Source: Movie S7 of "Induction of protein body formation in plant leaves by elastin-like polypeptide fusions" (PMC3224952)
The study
The authors transiently express fluorescent proteins, with or without an elastin-like polypeptide (ELP) tag, in Nicotiana benthamiana leaves by infiltrating Agrobacterium, and examine where the proteins are found in the cell and how the labelled structures behave.

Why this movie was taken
It is a drug-treatment experiment. The leaf expresses pPGEK, a GFP-ELP fusion with a secretory signal peptide and a KDEL endoplasmic reticulum retention signal. Green is GFP fluorescence from this fusion; the paper calls the round green bodies protein bodies. There is no separate marker for actin or any other structure. Latrunculin B (25 µM), an inhibitor of actin polymerization, was infiltrated into the lower (abaxial) leaf surface, and imaging followed after 1 h of treatment. Single panel, confocal time-lapse, 50 frames over 2 min 37 s (about 3.2 s per frame); no clock is printed. Scale bar 5 µm. No untreated control is shown in this movie.

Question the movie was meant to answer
How do the GFP-labelled bodies behave over time in leaf cells treated with latrunculin B?

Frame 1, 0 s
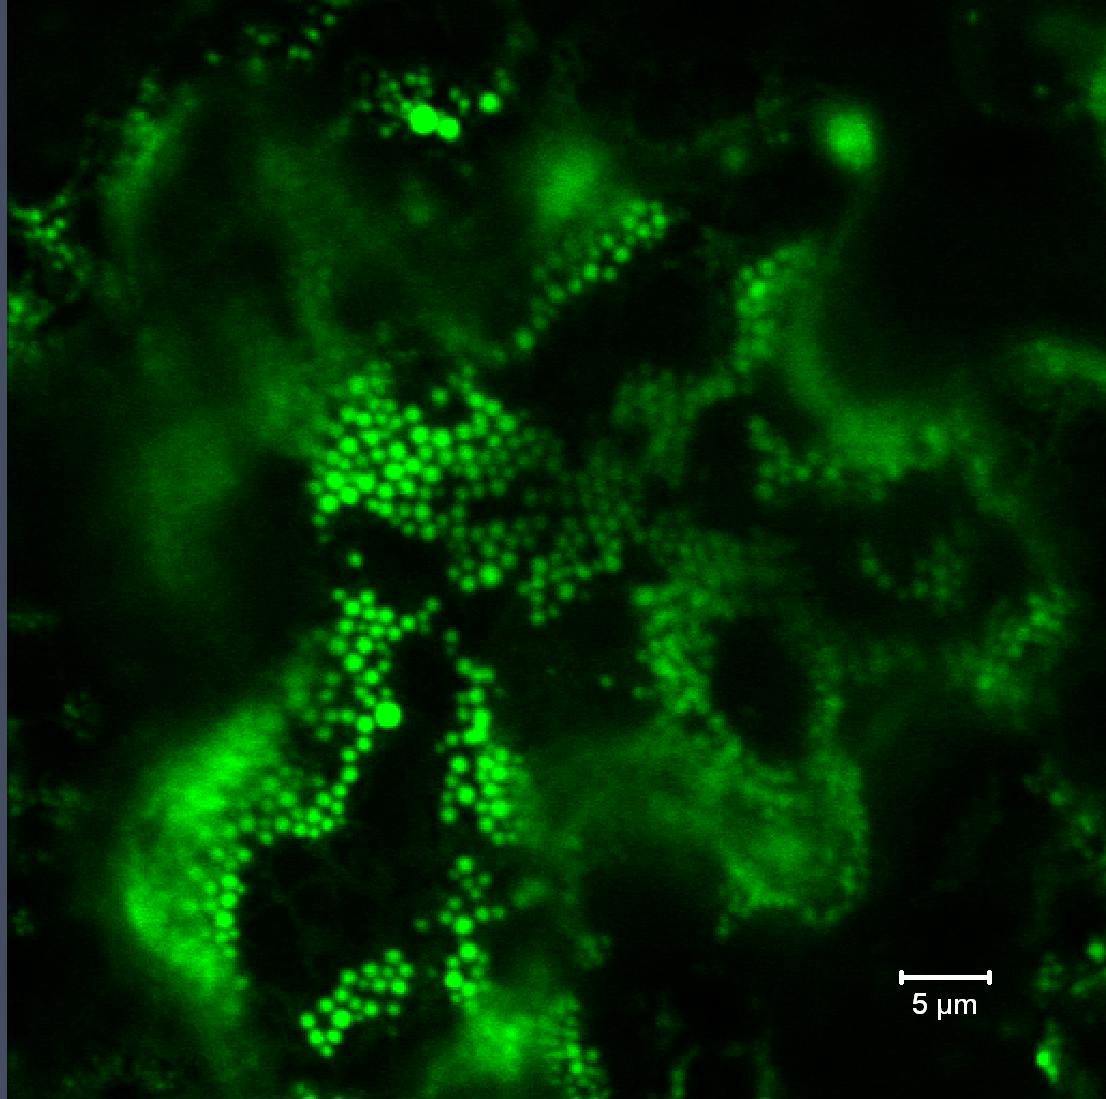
These leaf cells have packed the secretory GFP-ELP fusion into protein bodies. Its signal peptide sends the protein into the endoplasmic reticulum (ER) and the KDEL signal returns escapees; at high concentration the ELP chains probably self-associate and condense into droplets inside ER membrane. Most bodies here are roughly 0.5 to 1 µm across, with a few near 1.5 µm, and they stay discrete even where tightly packed.

In leaf cells generally, a large vacuole confines the cytoplasm to a thin cortical layer and strands, where myosins moving on actin filaments drive streaming and carry or remodel ER. Latrunculin B binds actin monomers and prevents polymerization, so filaments are lost as they turn over. The experiment asks whether the bodies' movement needs that actin system.

After an hour in the drug, the bodies lie in rafts and single-file chains around dark, GFP-poor spaces, probably vacuole or unlabelled organelles such as chloroplasts. Hazy patches are likely bodies or ER outside the focal plane. The clustering might reflect collapsed transport, but crowded cytoplasm could look the same without drug, and there is no control here. One frame cannot show motion, and actin itself is unlabelled, so its loss is assumed.

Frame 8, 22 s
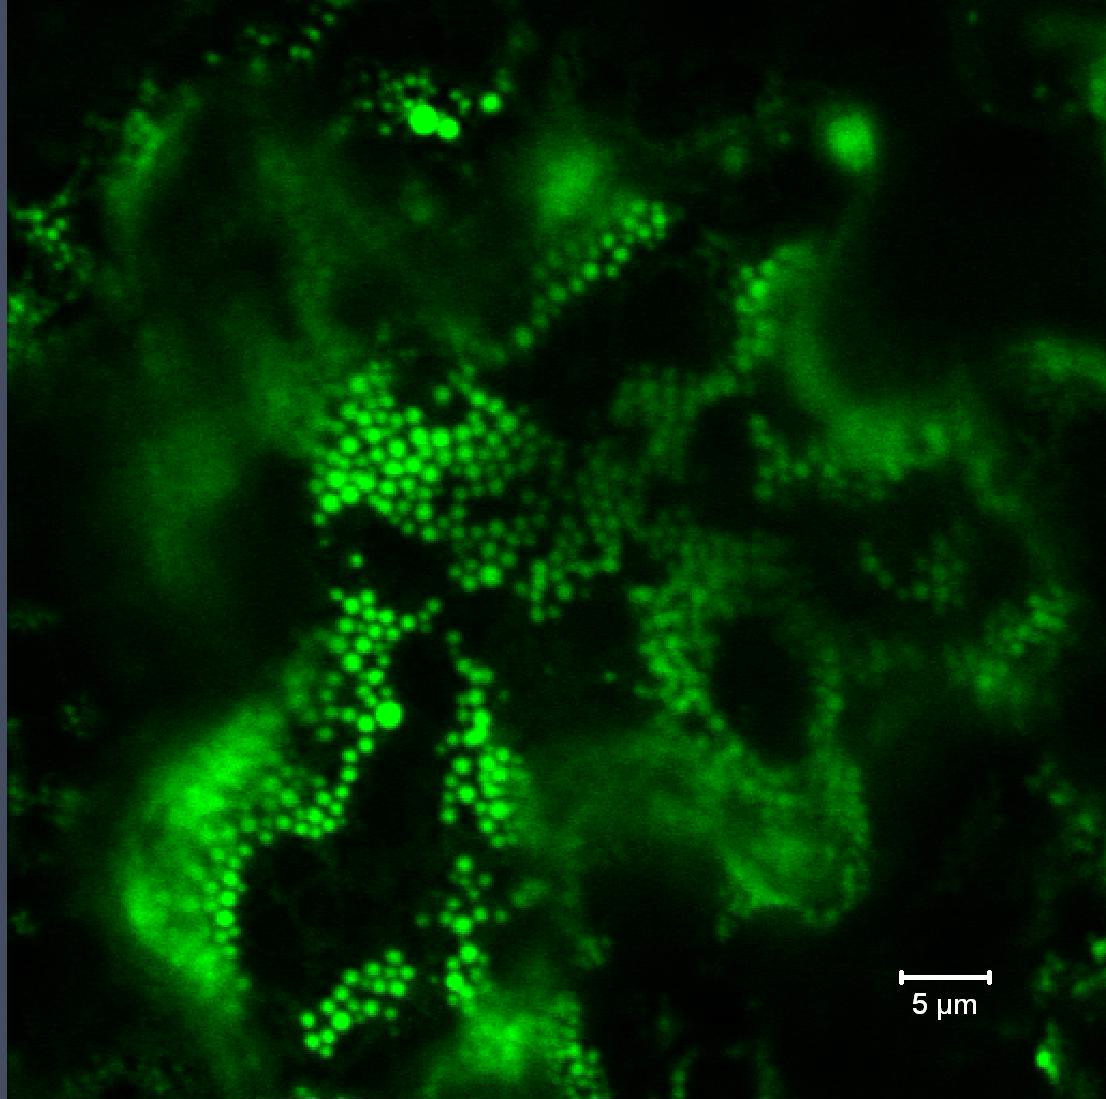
The protein bodies are nearly at a standstill: over 22 s they keep their places and neighbours in the rafts and chains, with only slight local shifts, mostly well under a body diameter. In untreated leaf epidermal cells, streaming commonly carries organelles at up to several µm per second, enough to cross this field in that time. The stillness therefore fits loss of actin-myosin transport, though without a control or actin marker the drug's role remains an inference, and an unhealthy or naturally quiet cell could look similar.

Crowding alone does not explain it, because the lone body in the gap between two clusters also stays put. A free sphere this size should wander visibly by diffusion, so the bodies are probably held by ER membrane, dense cytoplasm or the thin layer beside the vacuole. Touching bodies show no clear fusion, consistent with separate membranes or slow-coalescing contents.

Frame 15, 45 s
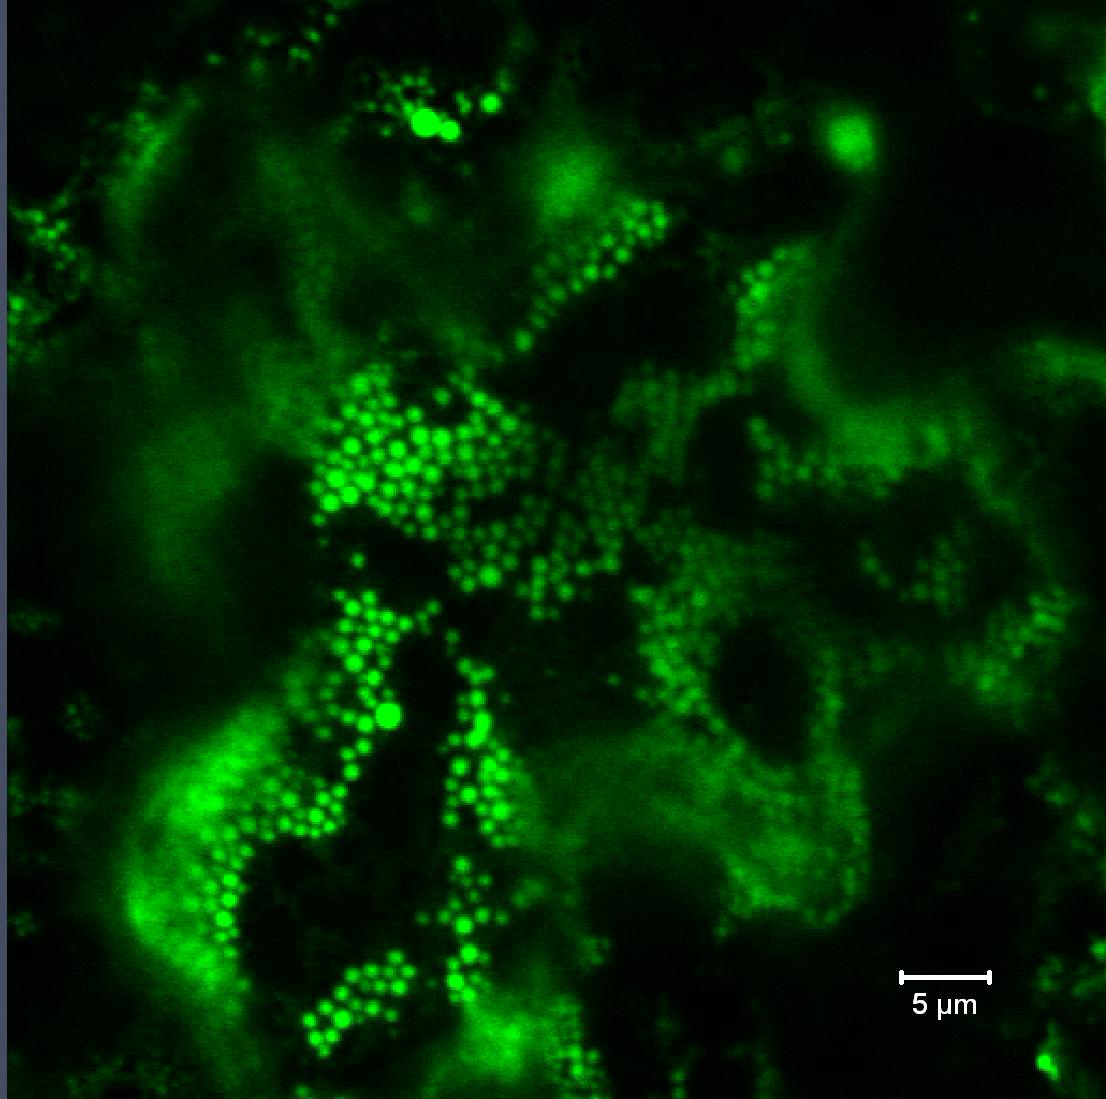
The protein bodies still show no directed transport. Through 45 s the rafts and chains keep the same members in the same order, and the lone body between the two clusters stays within a fraction of its own diameter. This strengthens the earlier reading: in living leaf cells organelles often stop and go, but a pause shared by this many bodies for this long is less likely than a general loss of drive. That is what missing actin tracks would predict, though actin remains unseen and there is no untreated cell to compare.

The remaining shifts are mostly below 0.1 µm and rarely approach 0.3 µm, and they do not share one direction, so confined thermal jostling is more likely than tissue drift. Bodies do not swap neighbours, so they are probably caged by one another and by ER membrane or stiff cytoplasm. The large touching pair near the cluster of tiny bodies also remains two distinct bodies, with no sign of fusion.

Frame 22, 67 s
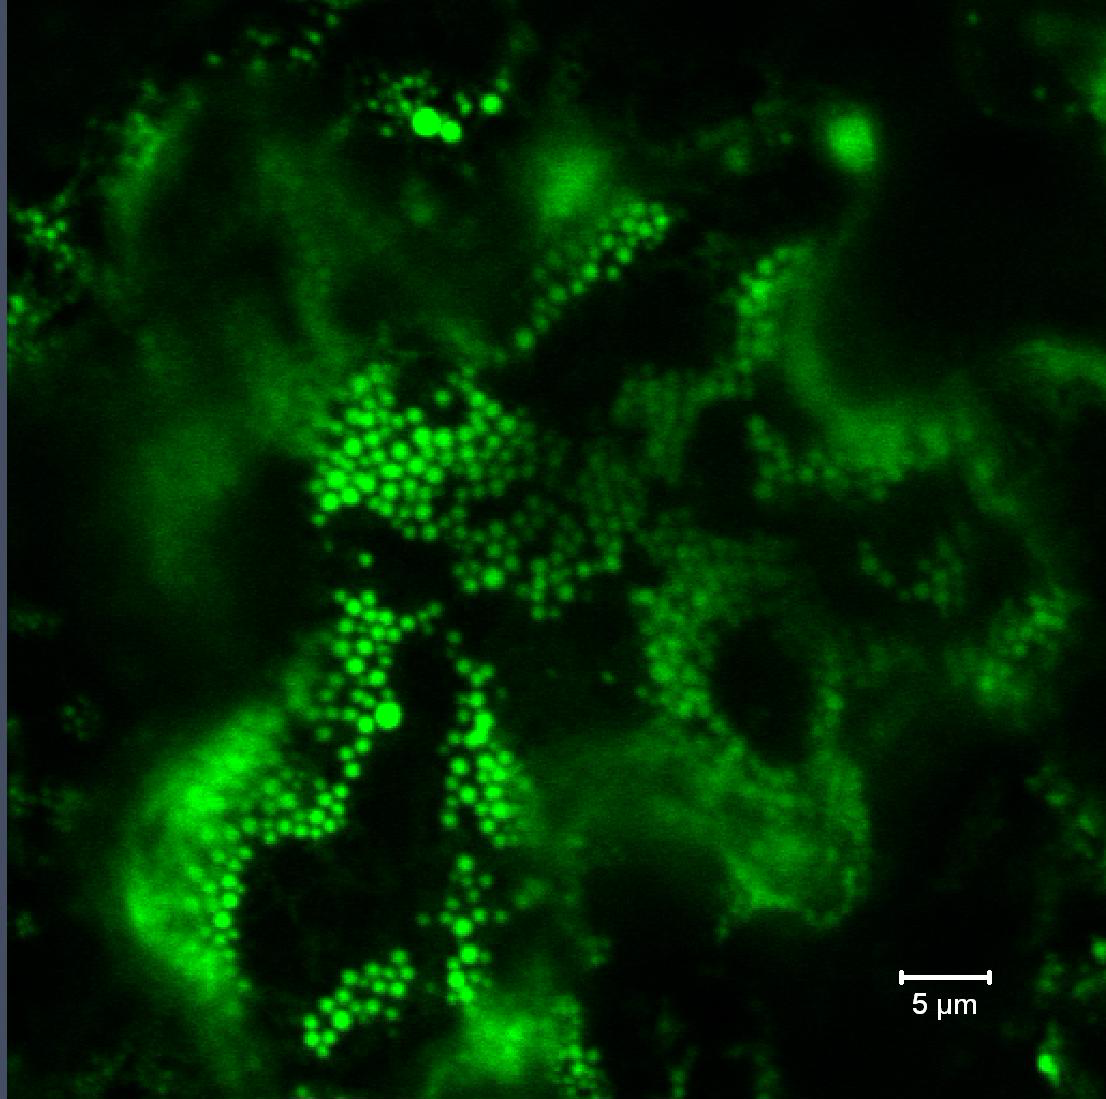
The protein bodies remain without directed transport through 67 s, but the least crowded one shows a little more freedom. The lone body between the two clusters creeps about 0.4 µm, roughly half its own diameter, over 22 s, moving along the gap, while the packed rafts on either side barely shift.

At about 0.02 µm per second, this creep is roughly 35 to 90 times slower than the mean speeds of 0.6 to 1.5 µm per second reported for organelles in this species (PMC4591342), so it does not suggest a working myosin-driven track. Because the neighbours do not follow it, whole-tissue drift is unlikely to be the full cause. The body probably undergoes confined diffusion or is slowly tugged by attached ER membrane, with fewer neighbours to cage it; residual actin activity cannot be excluded. The large touching pair still keeps its two separate outlines. Loss of actin-based drive remains the favoured explanation, not a demonstrated one.

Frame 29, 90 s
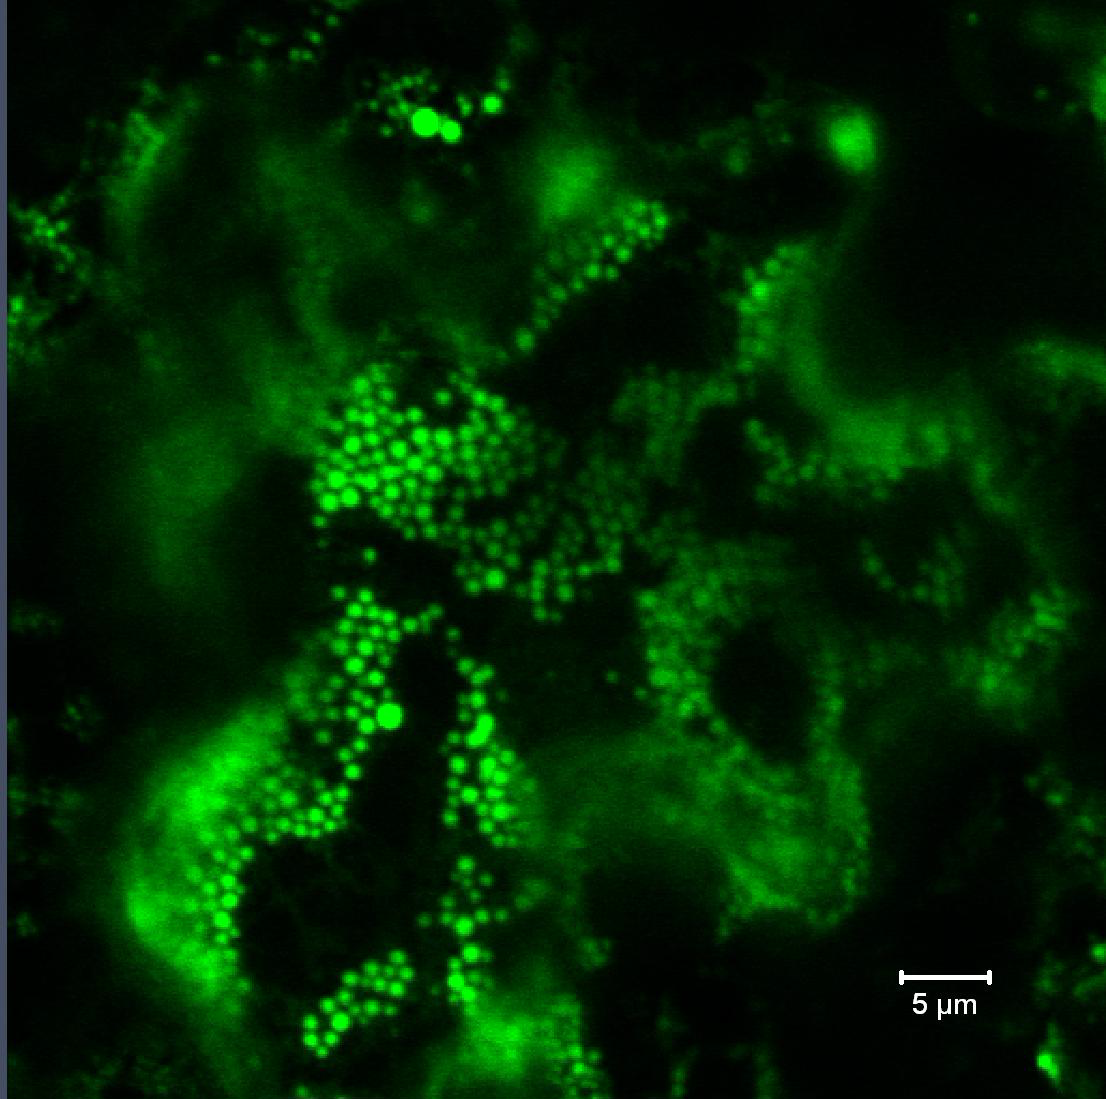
The protein bodies still show no transport at 90 s: rafts and chains keep their membership and order, and the large touching pair has not fused. The lone body between the two clusters creeps another 0.3 to 0.4 µm, gradually and without jumps, partly along the gap and partly toward the upper raft. Organelles pulled by myosin in plant cells often dart and pause, so this slow glide fits passive motion better.

Even as passive motion it is strongly restrained. If this single displacement were random diffusion, it would imply a coefficient of roughly 0.001 to 0.002 µm² per second, hundreds of times below that of a similar sphere in water. Attachment to ER, or confinement in a thin, viscous cytoplasmic layer, probably accounts for much of that.

The faint bodies lining a GFP-poor space beyond the dim side of the upper raft have also begun to shift, by about 0.2 µm as a group. The cytoplasm around that space may be slowly changing shape, though a slight focus change could contribute.

Loss of actin tracks remains the favoured cause of the standstill, but energy depletion or general cell damage would also stop myosin, and this movie cannot separate them.

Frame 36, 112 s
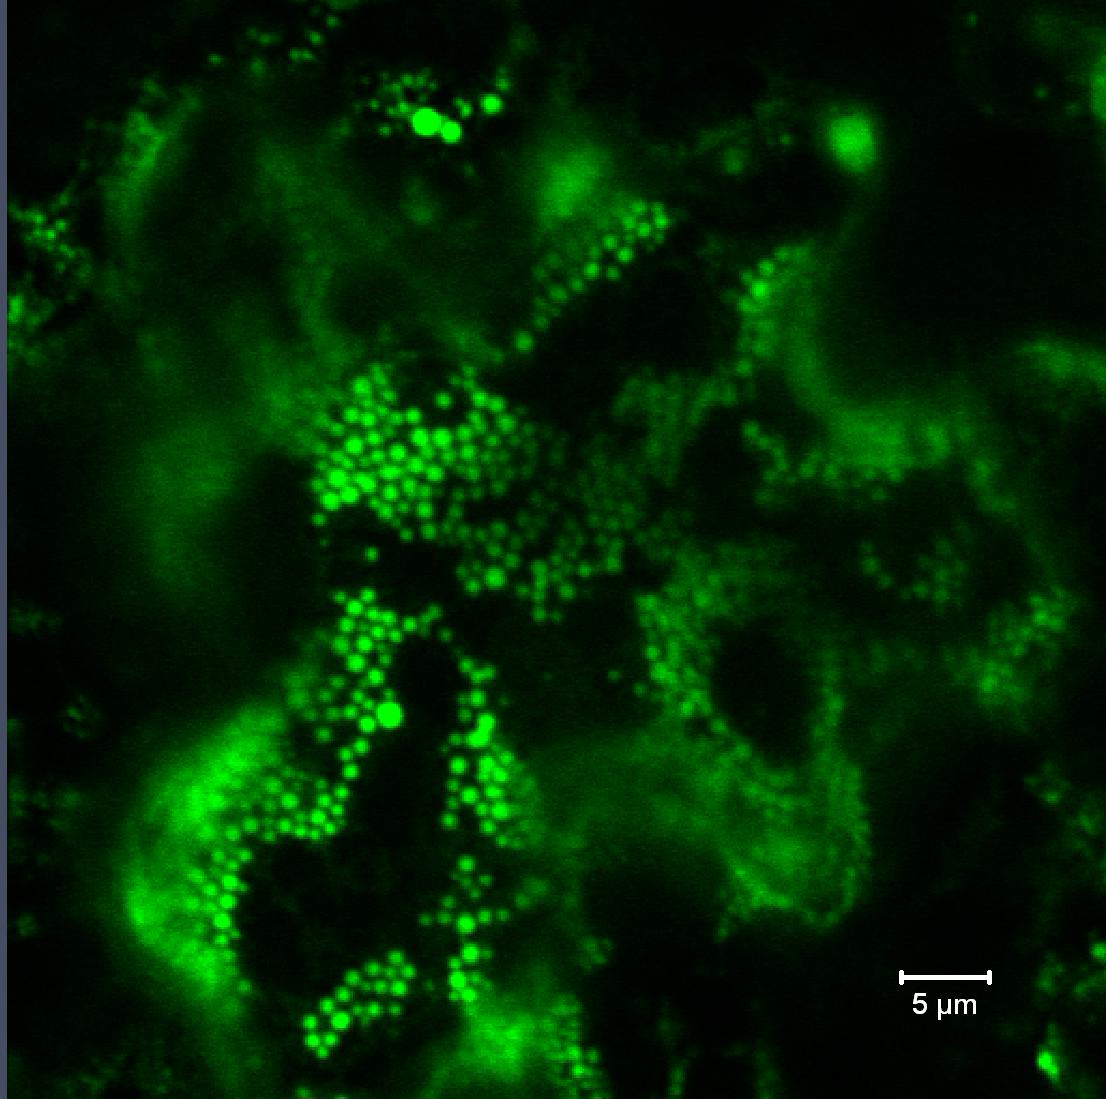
The protein bodies remain without transport, and the lone body between the two clusters has now almost stopped: after creeping 0.3 to 0.4 µm in each of the two previous intervals, it moves by only about 0.1 µm. A steady pull from the ER or residual flow should have kept it going, so this favours confined, irregular motion, or a tether that has reached its limit.

Meanwhile, a small body at the upper end of the chain opposite the lower raft shifts gradually by roughly 0.4 µm toward that raft while most neighbours hold still. The faint bodies around the GFP-poor space beyond the upper raft's dim side keep shifting by another 0.2 µm, several of them in step. Single loose bodies thus wander on their own, while that border deforms as a sheet, probably through slow relaxation of ER and cytoplasm.

The large touching pair remains unfused, and an elongated form in the chain opposite the lower raft does not round up. It is probably two bodies in contact, each kept apart by its own membrane. The cause of the arrest remains unresolved.

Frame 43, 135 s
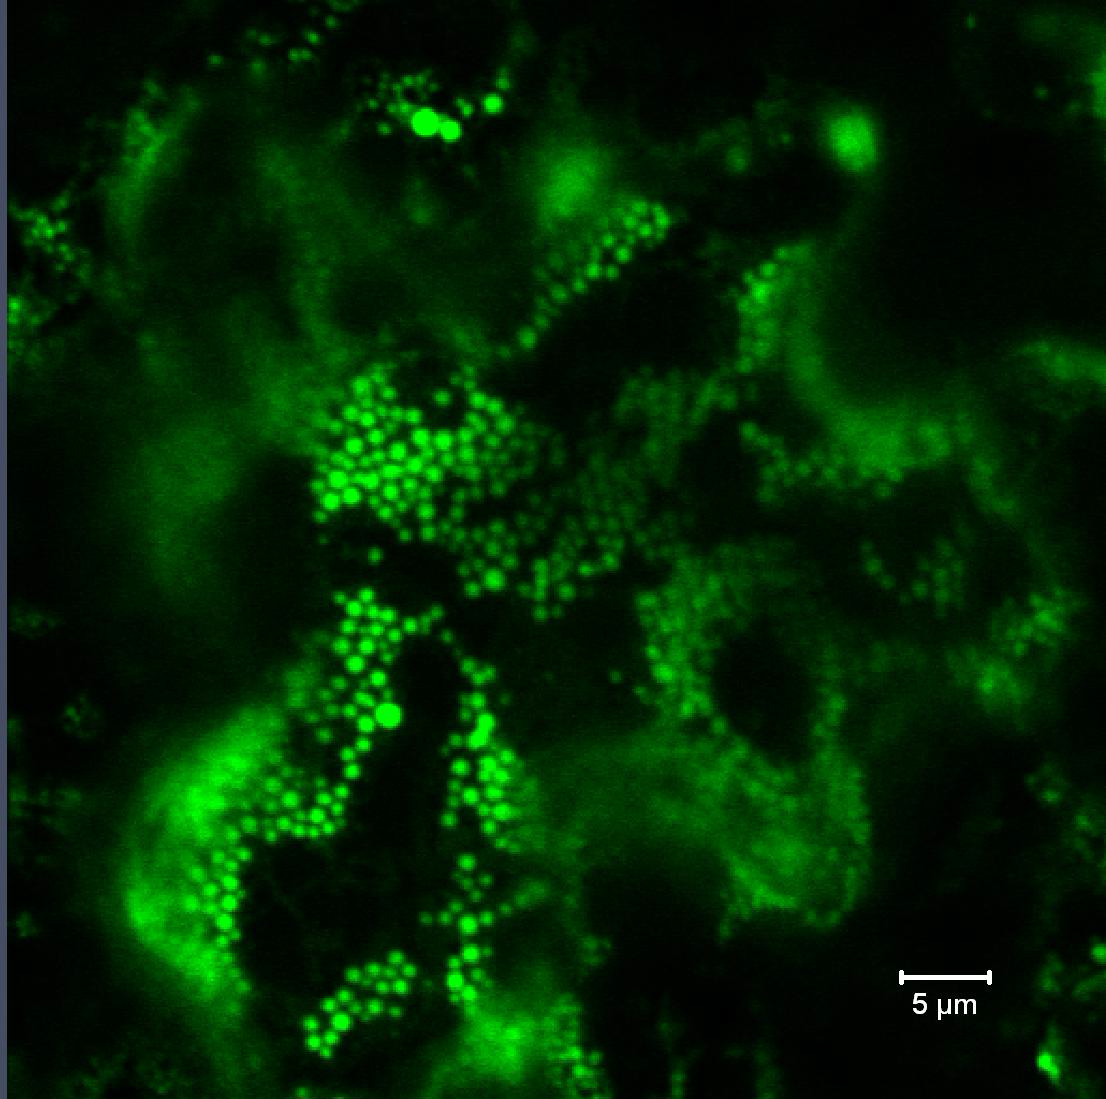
The protein bodies still go nowhere, and the two that crept earlier have little motion left. The lone body between the clusters drifts only about 0.2 µm, along the gap rather than farther up into it. The small body at the top of the chain opposite the lower raft holds its new position within about 0.1 µm. This supports short, confined excursions limited by ER attachment or surrounding cytoplasm, over a sustained pull.

The end body of the single-file chain above the upper raft moves roughly 0.3 to 0.4 µm toward its chain neighbours, and the next body shifts the same way by about 0.2 µm, while most of the chain stays put. Residual freedom thus keeps appearing at loose ends. Slight ER relaxation could also produce it, and would fit the faint border around the GFP-poor space, which is still moving by 0.1 to 0.2 µm.

The large touching pair and the elongated form remain unfused, so even close, lasting contact has not led to visible fusion over 135 s. The persistent arrest fits lost actin-myosin drive, but without a control its cause stays unproven.

